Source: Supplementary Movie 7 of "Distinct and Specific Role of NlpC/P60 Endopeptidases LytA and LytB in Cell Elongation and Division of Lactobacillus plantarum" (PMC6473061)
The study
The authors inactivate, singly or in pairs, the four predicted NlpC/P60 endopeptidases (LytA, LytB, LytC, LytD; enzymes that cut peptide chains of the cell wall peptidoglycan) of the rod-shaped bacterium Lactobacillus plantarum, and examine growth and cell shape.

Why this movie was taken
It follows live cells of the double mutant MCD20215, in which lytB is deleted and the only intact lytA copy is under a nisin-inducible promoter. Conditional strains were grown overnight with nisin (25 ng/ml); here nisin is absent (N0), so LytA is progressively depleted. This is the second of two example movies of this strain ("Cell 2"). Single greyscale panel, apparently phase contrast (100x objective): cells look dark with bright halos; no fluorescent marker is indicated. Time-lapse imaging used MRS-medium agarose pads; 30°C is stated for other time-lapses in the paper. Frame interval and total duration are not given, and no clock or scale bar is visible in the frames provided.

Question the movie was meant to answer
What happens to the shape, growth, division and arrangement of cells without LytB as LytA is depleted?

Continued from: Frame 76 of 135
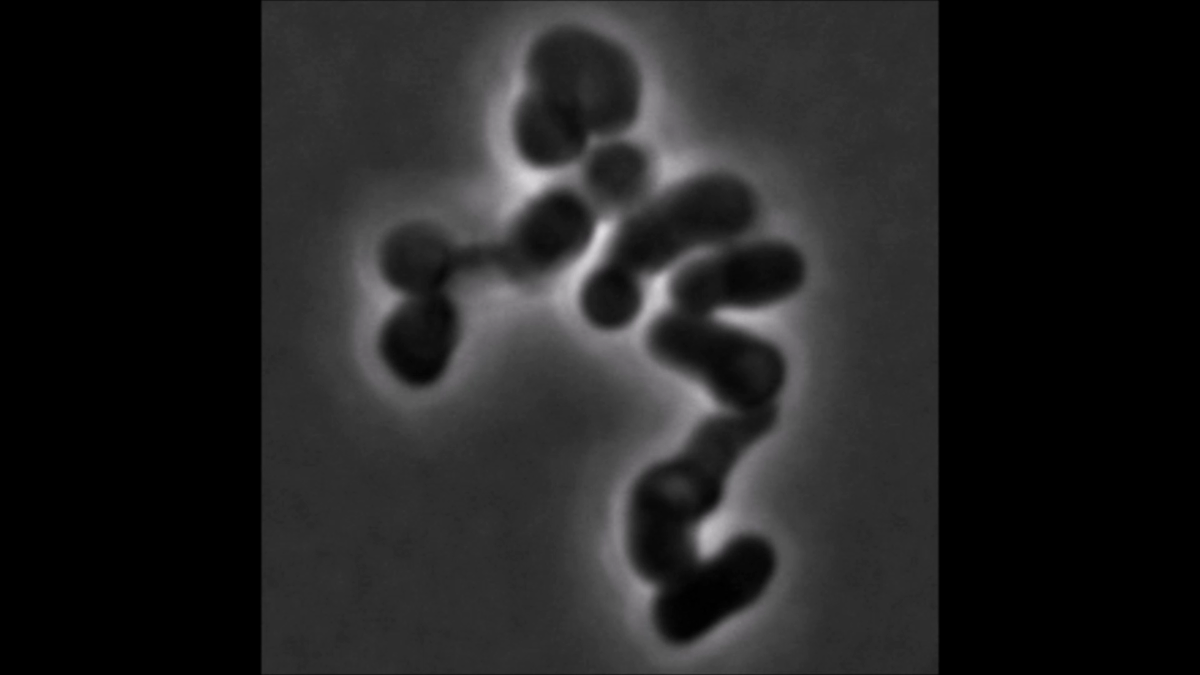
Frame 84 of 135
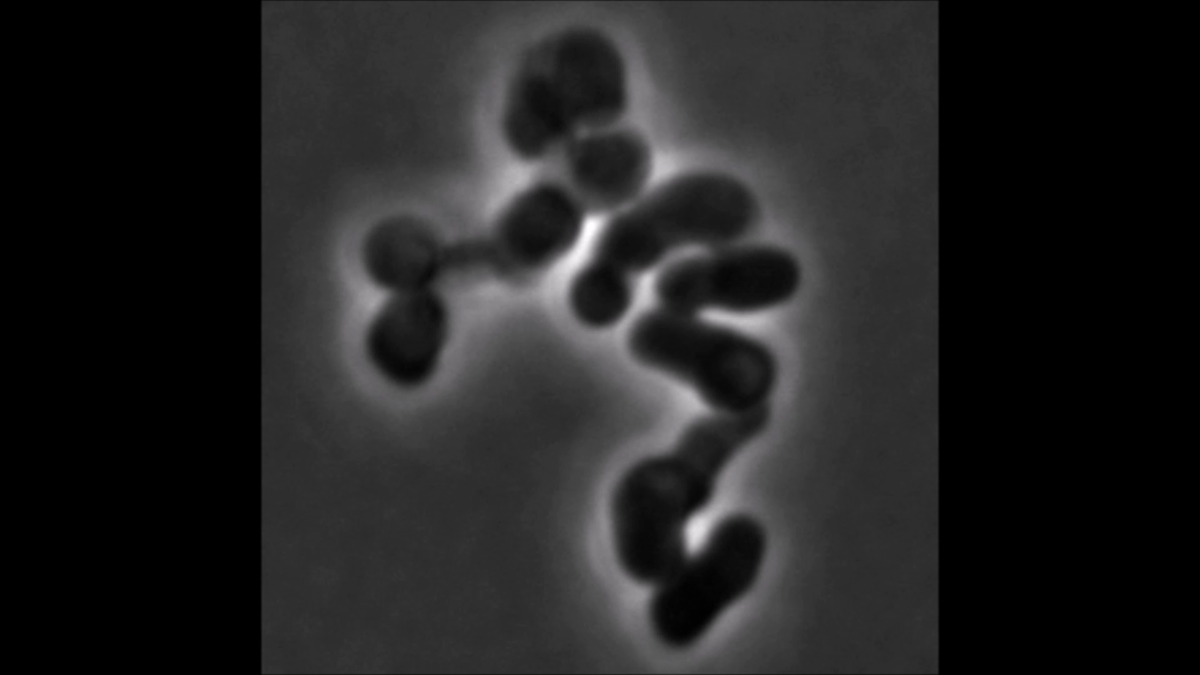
The rounded pair stops looking like a simple pair: its larger body shrinks abruptly in profile, leaving a dark lobe beside a paler, ragged flank. The large body may have been two overlapping cells that have now rolled apart, or one compartment may be losing contents. Its uneven outline keeps lysis possible, but rolling is equally plausible.

The round end unit of the bulging cluster becomes clearly wider, by about a fifth or more, and flattens where it meets this group. Turgor is probably inflating a poorly patterned wall, since its earlier shrinkages came in exposures where the whole field was soft, though tilt is not excluded. The rounded lobe at the cluster's other end pales further. The link remains thin.

Elongation continues in the main chain: the elbow's outer arm gains about 9% and the dark end segment about 6% in this one step, and the end segment swings upright on its junction without release. The short rod shows a thick outer half beside a narrower one, again pointing to weak width control or a hidden septum. The shaft's shoulder darkens again, supporting tilt rather than loss of contents there.

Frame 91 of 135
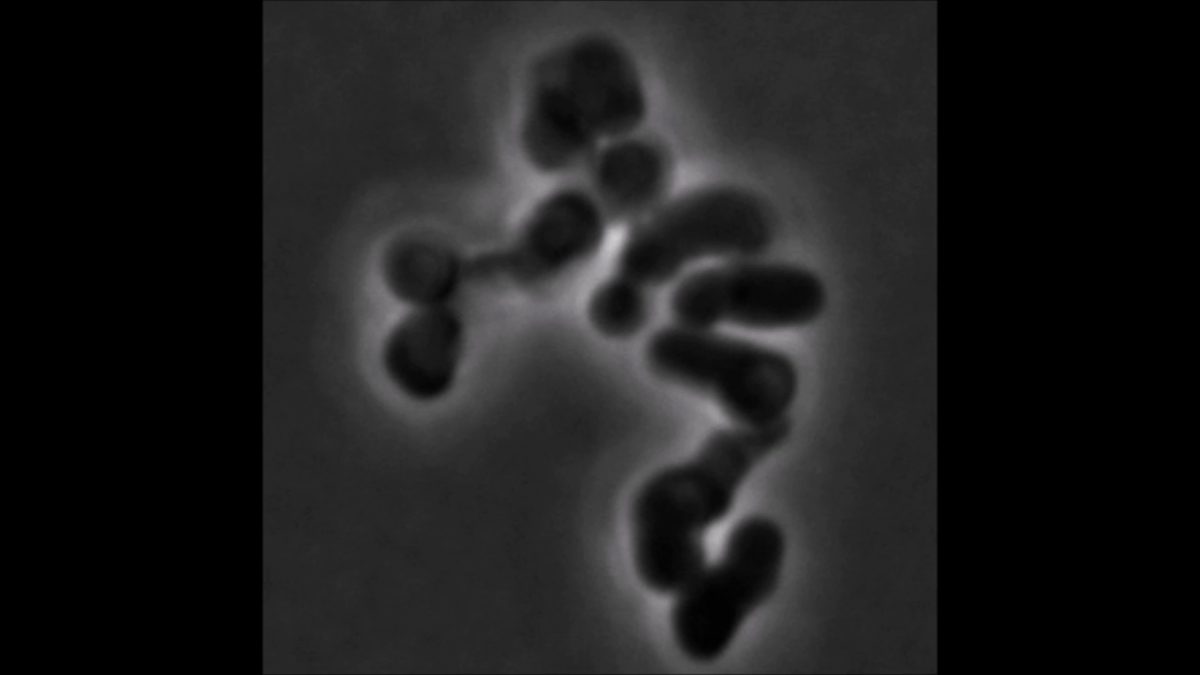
The chain keeps forming division sites. The dark end segment, a nearly straight rod before, now shows a waist with a sharp notch on one flank, separating a broad dark half from a narrower, slightly paler one. Probably a septum is closing or starting to split inside it, though a rotating rod could also expose an older constriction. The sphere's neck to the short rod thins too, but the two still touch. Between the short rod and the elbow's outer arm, by contrast, no dark connection remains: the arm's pole lies well past the rod's tip and the boundary is as bright as the background, so these two cells have probably come apart and merely lie side by side.

Growth persists: the outer arm gains about 5%, while the other arm hardly changes. The pale half of the shaft now breaks into a wider piece and a faint, thin piece against the elbow. That thin piece may be a small compartment losing its contents; tilt remains possible.

The round end unit looks smaller, but this exposure is dimmer and soft overall, and the unit is still wider than at frame 69, so swelling remains the likelier reading. The rounded pair keeps its ragged flank, and lysis there remains unproven.

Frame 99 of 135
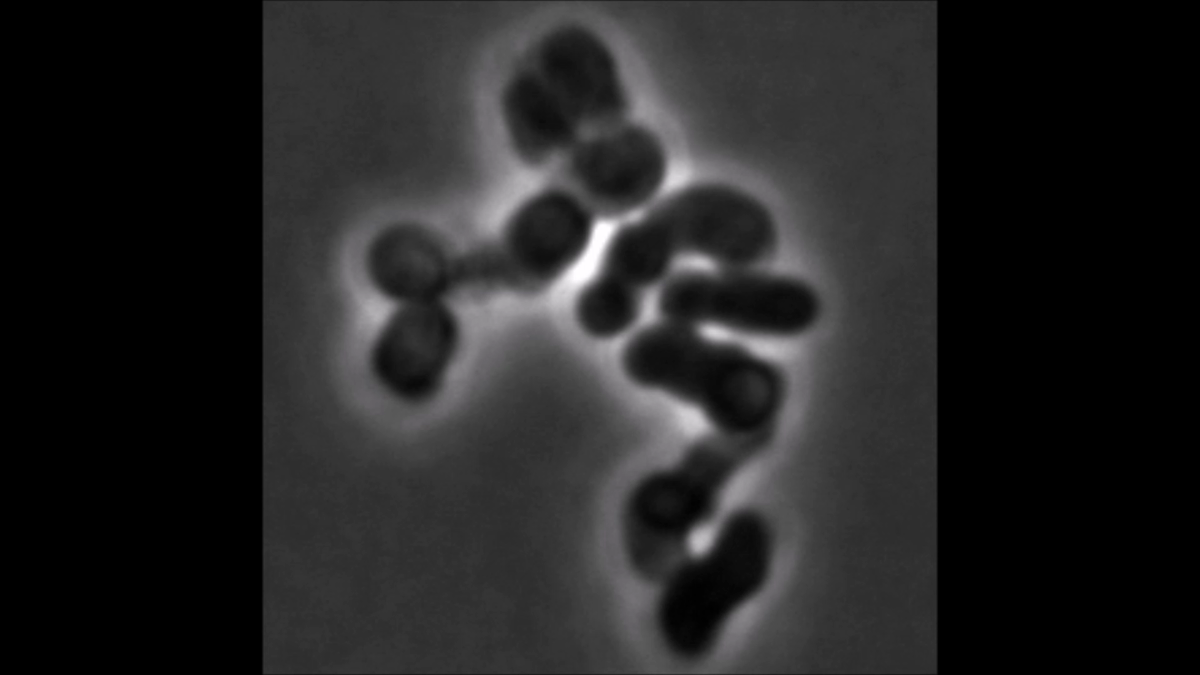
A compartment of the shaft fails abruptly. The outer part of its thick half, among the darkest material in the chain until now, pales in a single exposure to about two-thirds of background brightness, leaving a faint outline, while the shoulder on one side and the end segment on the other stay dark. Sudden lysis, with closed septa protecting the neighbours, is the best explanation; tilt would be unlikely to spare both.

The short rod now shows two bodies: a rounded inner unit next to the sphere, and a broad, bent outer unit, still joined. This supports the hidden septum suspected earlier. The outer unit is wider rather than longer, probably from poorly directed wall growth, though sharper focus may contribute. Rod-like elongation continues beside it: the elbow's outer arm gains about 7% at constant width. The other arm thickens near the elbow, while its far pole becomes a dark ring around a pale centre, most likely a pole tilting up.

The cluster's link is grainy but slightly broader and darker than before, which does not support collapse. The end segment's notch has softened, so a closing septum there is less certain. The rounded pair shows a clean cleft, favouring rolling over lysis.

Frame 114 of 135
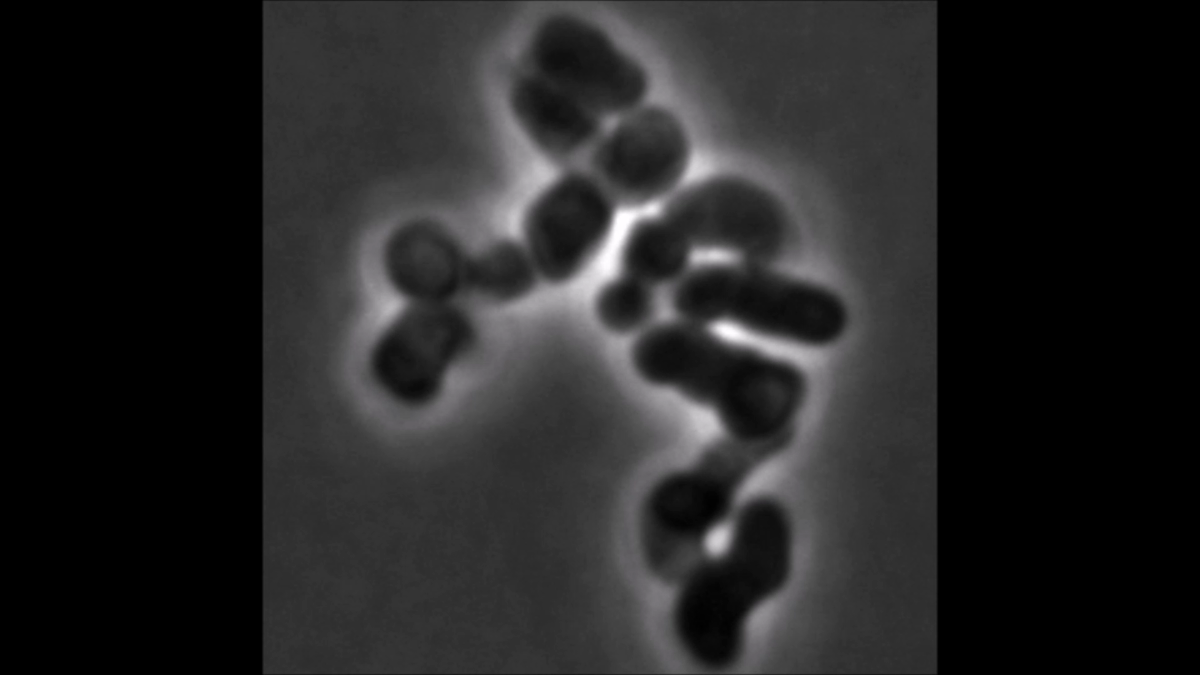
The thin link in the bulging cluster is not an empty remnant. It resolves progressively into a small, rounded, moderately dark body with narrow junctions on both sides. A collapsed cell should not regain a smooth outline and density; more likely a small, intact compartment had been tilted or defocused. Its middle neighbour changes from a round profile to a short, thick rod over the same interval, as if both are settling flatter, though the neighbour may also have grown.

The shaft's emptied part behaves differently: it does not refill over two further exposures and becomes slightly paler, while the shoulder and end segment stay dark, which strengthens the case for lysis there. The narrow half of the shaft fades as well.

Division sites again become clearer. The cluster's outermost lobe gains a notch, and the dark end segment's waist sharpens into a bend between two lobes, reviving the case for a septum there. The rounded pair now lies as two smooth, short rods, which favours rolling over lysis.

Elongation is plain in the elbow: over these two exposures the outer arm gains about 12% and the other arm about 6%, with a bright gap opening between them along most of their length.

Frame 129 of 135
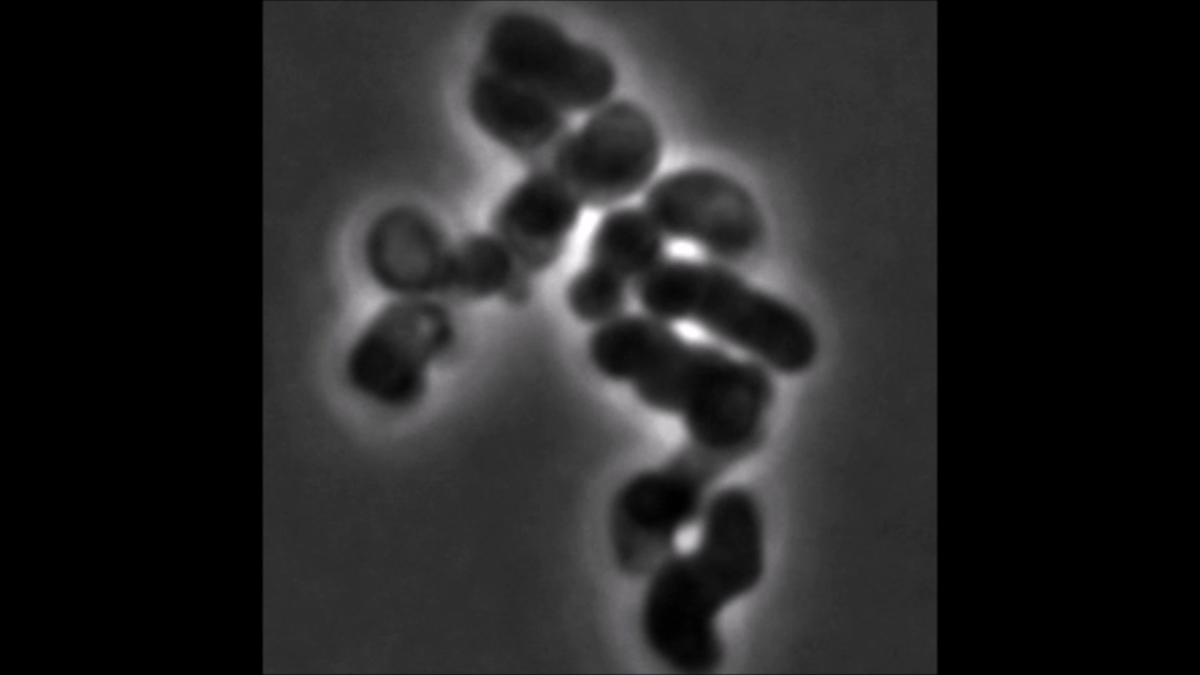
Cells that have rounded up pale while rod-shaped neighbours stay dark and grow. The cluster's inner end lobe becomes a dark ring around a centre brighter than the background, and the broad, bent unit of the short rod rounds into a shorter profile with a similarly pale centre. Both had paled gradually and jump together at frame 129, so a focus change across thick, rounded cells probably contributes, alongside any loss of cytoplasmic density. The cluster's middle unit, a uniformly dark short rod, changes abruptly into a smaller dark body and a much paler part toward the link, with a faint ragged tag beside their junction. One compartment may have lysed behind a closed septum, leaving wall or released material. The notched outermost lobe also develops a bright patch in one half, so its wall may be failing too.

In the main chain, the elbow's outer arm lengthens by about 9% over two exposures and swings outward. A bright gap separates it from the rounded unit's tip, and no dark connection to the other arm remains visible at the apex. These daughters have probably separated, though they stay side by side and thin tethers would be invisible. The sphere and the two lobes of the end segment remain joined to their neighbours.

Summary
A rod must cut peptidoglycan to admit new wall and to split septa. In this strain LytB is absent and LytA is presumably diluted by growth. The cells are already bent, lobed and joined at frame 1. No interval is given, and the 135 frames hold only 18 exposures, so speeds within a step cannot be read. Through frame 54 the chain folds at its joints, and an apparent single rod resolves into joined units. Growth is clear in the rods: the elbow's outer arm lengthens about 1.75-fold from frame 61 to 129 and the other arm about 1.4-fold, while the end segment gains about a third from frame 39 to 84. Other units widen instead: the cluster's round end unit and the short rod's outer unit swell and pale. The shaft's thick half loses its density in one exposure (frame 99) and does not recover by 129, so lysis is likely; its narrow half, always paler, fades gradually. The cluster's link looked lost but regained density by frame 114. Two junctions of the main chain fade to background brightness, so some daughters probably part while staying side by side.

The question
The movie answers partly. Cells without LytB, under LytA-depleting conditions, are bent, uneven in width and often rounded (frames 1, 54, 129). Growth persists but differs between neighbours (frames 61 to 129). Constrictions keep forming, which suggests continued division, although no septum is stained (frames 39, 91, 114). Arrangement is a compact folded zigzag. Folding is not by itself a separation defect: in the companion wild-type movie, daughters also hinge and slide past each other after constricting. At least one compartment probably lyses (frame 99) and others may (frame 129). This movie alone cannot say which defects come from losing LytA, because the cells are abnormal at the start and LytA is not measured. In the companion examples, ΔlytB cells stay straight rods in chains, whereas cells depleted of LytA alone bend, bulge and form small spheres, so the shape defects probably owe most to LytA. Other work fits: lytA mutants lose rod shape, misplace septa and contain many damaged cells, while final daughter separation depends mainly on another hydrolase, Acm2 [PMC3533731].

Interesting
1. Neighbours in one chain have different fates: the shaft's thick half empties abruptly while the adjoining shoulder and end segment stay dark and the elbow arms grow (frames 91 to 129). Closed septa may confine wall failure. Fairly sure for the shaft, less so for the cluster's pale parts. Propidium iodide with a cytoplasmic fluorescent protein would separate lysis from tilt.

2. Junctions differ. The end segment's joint with the shaft bends sharply yet stays dark (frames 39 to 91), while the short rod's joint with the elbow fades by frame 69 and the two arms' joint by frame 129. Septa may be cut at different rates, or some may be misplaced or overbuilt. The difference is clear; its cause is a guess. Membrane and fluorescent D-amino acid labels, with electron microscopy of septa, would show how far each is cut.

3. Some units widen and pale while others elongate at steady width (frames 61 to 129), so rod patterning may fail cell by cell, perhaps because residual LytA is unequally shared. In Bacillus subtilis, depleting one of its two redundant elongation D,L-endopeptidases in the absence of the other stops growth and leads to lysis [PMC7299342]. Moderately sure of the pattern, unsure of the cause, since focus alters pale, rounded profiles. Z-stacks with tagged LytA and D-amino acid pulses would test whether low-LytA cells lose axial insertion.

